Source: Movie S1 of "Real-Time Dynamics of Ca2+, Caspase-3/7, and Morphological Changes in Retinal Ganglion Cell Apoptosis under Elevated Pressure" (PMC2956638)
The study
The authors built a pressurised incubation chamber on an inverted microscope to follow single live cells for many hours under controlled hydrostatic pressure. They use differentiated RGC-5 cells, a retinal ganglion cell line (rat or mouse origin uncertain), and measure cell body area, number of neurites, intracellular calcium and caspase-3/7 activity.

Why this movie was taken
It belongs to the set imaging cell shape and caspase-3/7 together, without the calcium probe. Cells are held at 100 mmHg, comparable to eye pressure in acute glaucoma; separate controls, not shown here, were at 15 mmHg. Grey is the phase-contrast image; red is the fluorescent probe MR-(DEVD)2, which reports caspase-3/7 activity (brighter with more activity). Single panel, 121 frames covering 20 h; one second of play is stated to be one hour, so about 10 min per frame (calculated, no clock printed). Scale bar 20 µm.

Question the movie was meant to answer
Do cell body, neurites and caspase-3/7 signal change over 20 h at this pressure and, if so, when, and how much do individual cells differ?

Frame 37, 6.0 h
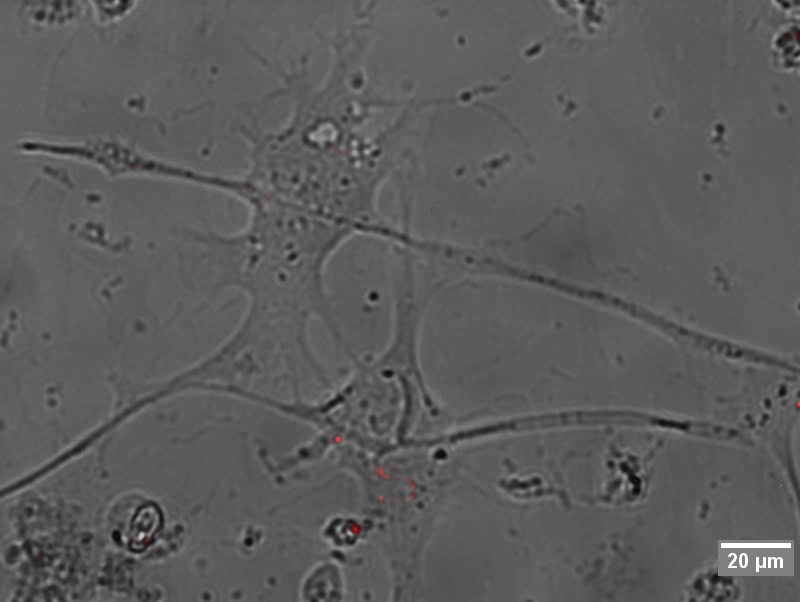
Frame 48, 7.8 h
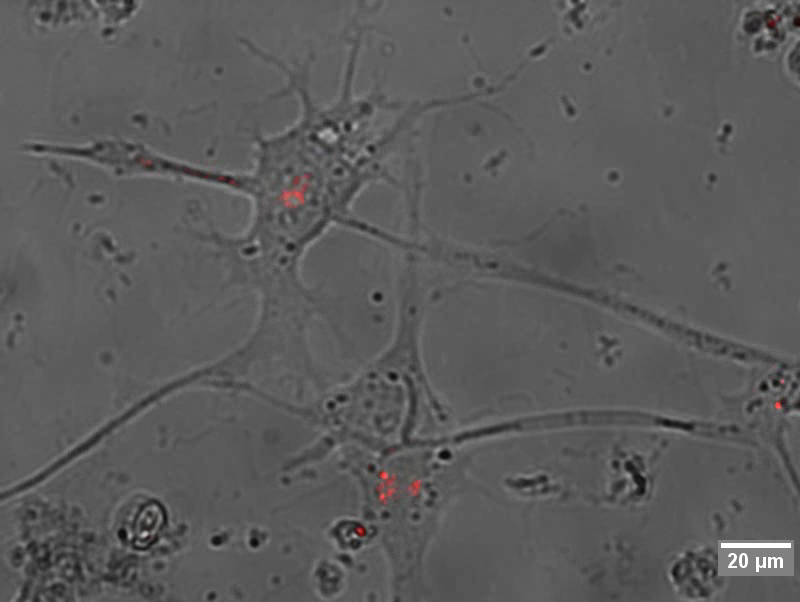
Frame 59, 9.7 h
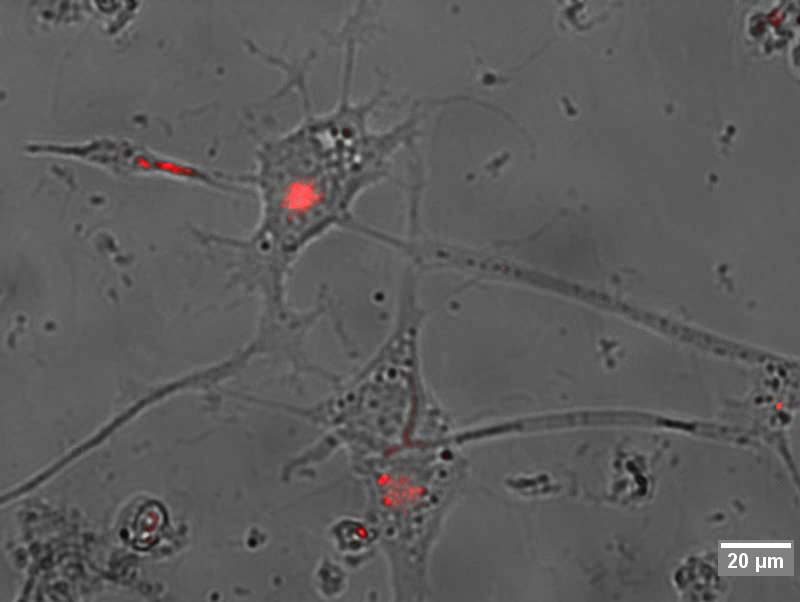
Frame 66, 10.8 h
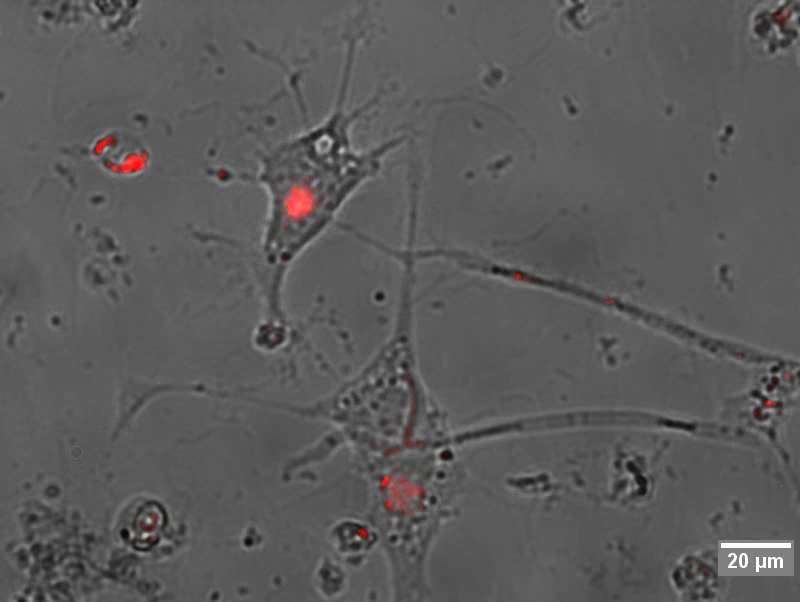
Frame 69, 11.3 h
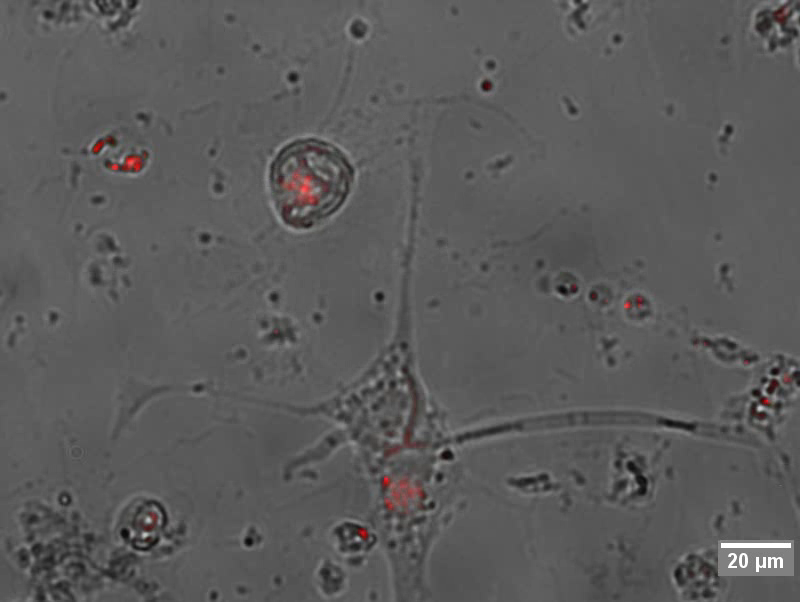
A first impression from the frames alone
A remnant that had gone dark hours after collapse becomes reporter-positive again. The lower-left body looks almost free of reporter signal from about 5-8 h, yet has a central signal by 9.7 h, clearly shows it through 11-16.5 h and is bright at 20 h. The lower-right clump also becomes positive late. The detached crossing-neurite piece instead loses signal by about 16 h and stays dark, and the right-edge remnant stays dim, so focus or illumination alone does not easily explain all of them. New caspase activity in a body that long dead would be surprising. It may take up or bind dye freed by neighbours, or other proteases may cleave the substrate. The freed Magic Red dye is a cationic cresyl violet type and might bind nucleic acid in remnants that contain a nucleus, but the dim right-edge soma argues against a simple nucleus rule. If real, late signal in a body need not date its own caspase activity.

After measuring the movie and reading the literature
One collapsed cell regains caspase dye hours later
One of four remnants that had lost an early red caspase-dye signal became red again from about nine hours, as a more central, diffuse glow; this modest return is real in the pixels, its cause is untested, and the very bright look at 20 hours is mostly a brightness jump across the whole picture.

The deciding tests for cause (membrane dye, DNA stain, pre-cleaved dye, late inhibitor) cannot be run here, and two of my own measurements weakened the first reading.

A cell at the lower left collapses within two hours of 100 mmHg. Its punctate red reporter signal fades over about 3-7 h, and from about 9 h a more central, diffuse red appears. Of four remnants that lost early signal, this is the only one that clearly regains it; a debris cluster and two neurite beads do not. A detached neurite piece and the right-edge soma region lose signal later. The lower-right clump was dark at first, so it does not count as a return.

How large is it? The reference spot also sags at 5-8 h, exaggerating the trough. In frames matched for spot brightness the fixed core is 1.7-4.5 in seven trough frames and 9.8-12.5 in seven later ones. A mask that follows the body gives only about two-fold and does not confirm a rim-to-core switch. The core follows spot brightness closely while it rises (r 0.94), and the fold change depends on an unknown display floor. The shifted centroid and change from puncta to disc are what remain of the change of place. The 20 h brightness is largely shared: all objects step at frames 104-105, 113-115 and 119-121.

Best guess (about 40%): vesicle-held dye is lost, then the permeable remnant takes up dye or probe. A sister Magic Red product is described in lysosome-like vesicles, and dying cells admit outside molecules. Permeability, a nucleus and binding are inferred, and three of four remnants staying dark shows that death alone is not enough. Late cleavage by caspase or another protease (25%), display effects (20%) and moving or refocused puncta (15%) remain open.

The source paper shows this body, unlabelled, at 4, 8, 12, 16 and 20 h in Fig 2A without comment. Figs 5 and 6 show other cells whose late reporter follows early shrinkage; Figs 7B, 8 and S2B plot the delay, read as late caspase activation. The earlier loss in this one body is what is left as new. It is a caution that late red in a dead body need not date its caspase activity, not evidence against the paper's population result. Supporting Information S1, needed to know whether probe stayed in the medium, was unavailable, and no other movie exists for repetition.

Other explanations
1. Late cleavage in the remnant by residual or newly active caspase, or another protease (the paper's reading for other cells). For: late reporter in collapsed cells is a population finding there, absent at 15 mmHg. Against: this body already had reporter signal at 0-4 h; few cells die at 15 mmHg, so that control does not separate cleavage from uptake. About 25%.
2. Display gain, clipped floor or focus. For: shared steps; core follows spot brightness over frames 53-66 (r 0.94); trough deepened by the reference sag; gain shrinks if the hidden floor is large. It explains most of the 20 h brightness. Against: no overlap at matched spot brightness, and a changed centroid. About 20% for the 8-10 h return.
3. Old puncta moved, spread or refocused as the body rounded. For: in a tracked mask red is central throughout and core/outer ratio does not rise. Against: near-dark interval of about 2-3 h, diffuse rather than punctate. About 15%.

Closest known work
Nearest: PMC2956638 (source, opened): late reporter in already shrunken cells, read as caspase onset. New here: in 1 body an earlier signal was lost before the late one, visible in its Fig 2A but not described.
PMC2866574 (opened at passages): Magic Red cathepsin product in vesicles that may be lysosomes; different substrate, living lens cells, no remnants.
PMC8720079 (opened at passages): molecules enter cells in apoptosis-driven secondary necrosis; different probes, no caspase-dye return.
PMC5253725 (opened at passages): caspase FRET sensor lost at secondary necrosis, on average 45 min-3 h after activation; loss, no return.
PMC10459729 (not opened, abstract only): acridine orange reports lysosomal leakage.
8 searches found no report of a Magic Red DEVD signal lost and regained in a dead body; the search covers titles and abstracts only.

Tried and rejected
First reference and detached-piece boxes were misplaced and redone. Normalising by the middle or upper cell was rejected because their own signal rises. Specific resurgence at 20 h rejected: steps shared by all objects. My fixed-mask claim of a 10-fold rim loss and compartment switch was withdrawn after the tracked mask did not reproduce it. My 3-4-fold core gain was reduced to 'about 2-fold tracked, larger in the fixed core, floor-dependent'. Phase-texture area did not follow the visible swelling (about 3,700-4,300 px throughout), so swelling is by eye. No exact repeated frames.

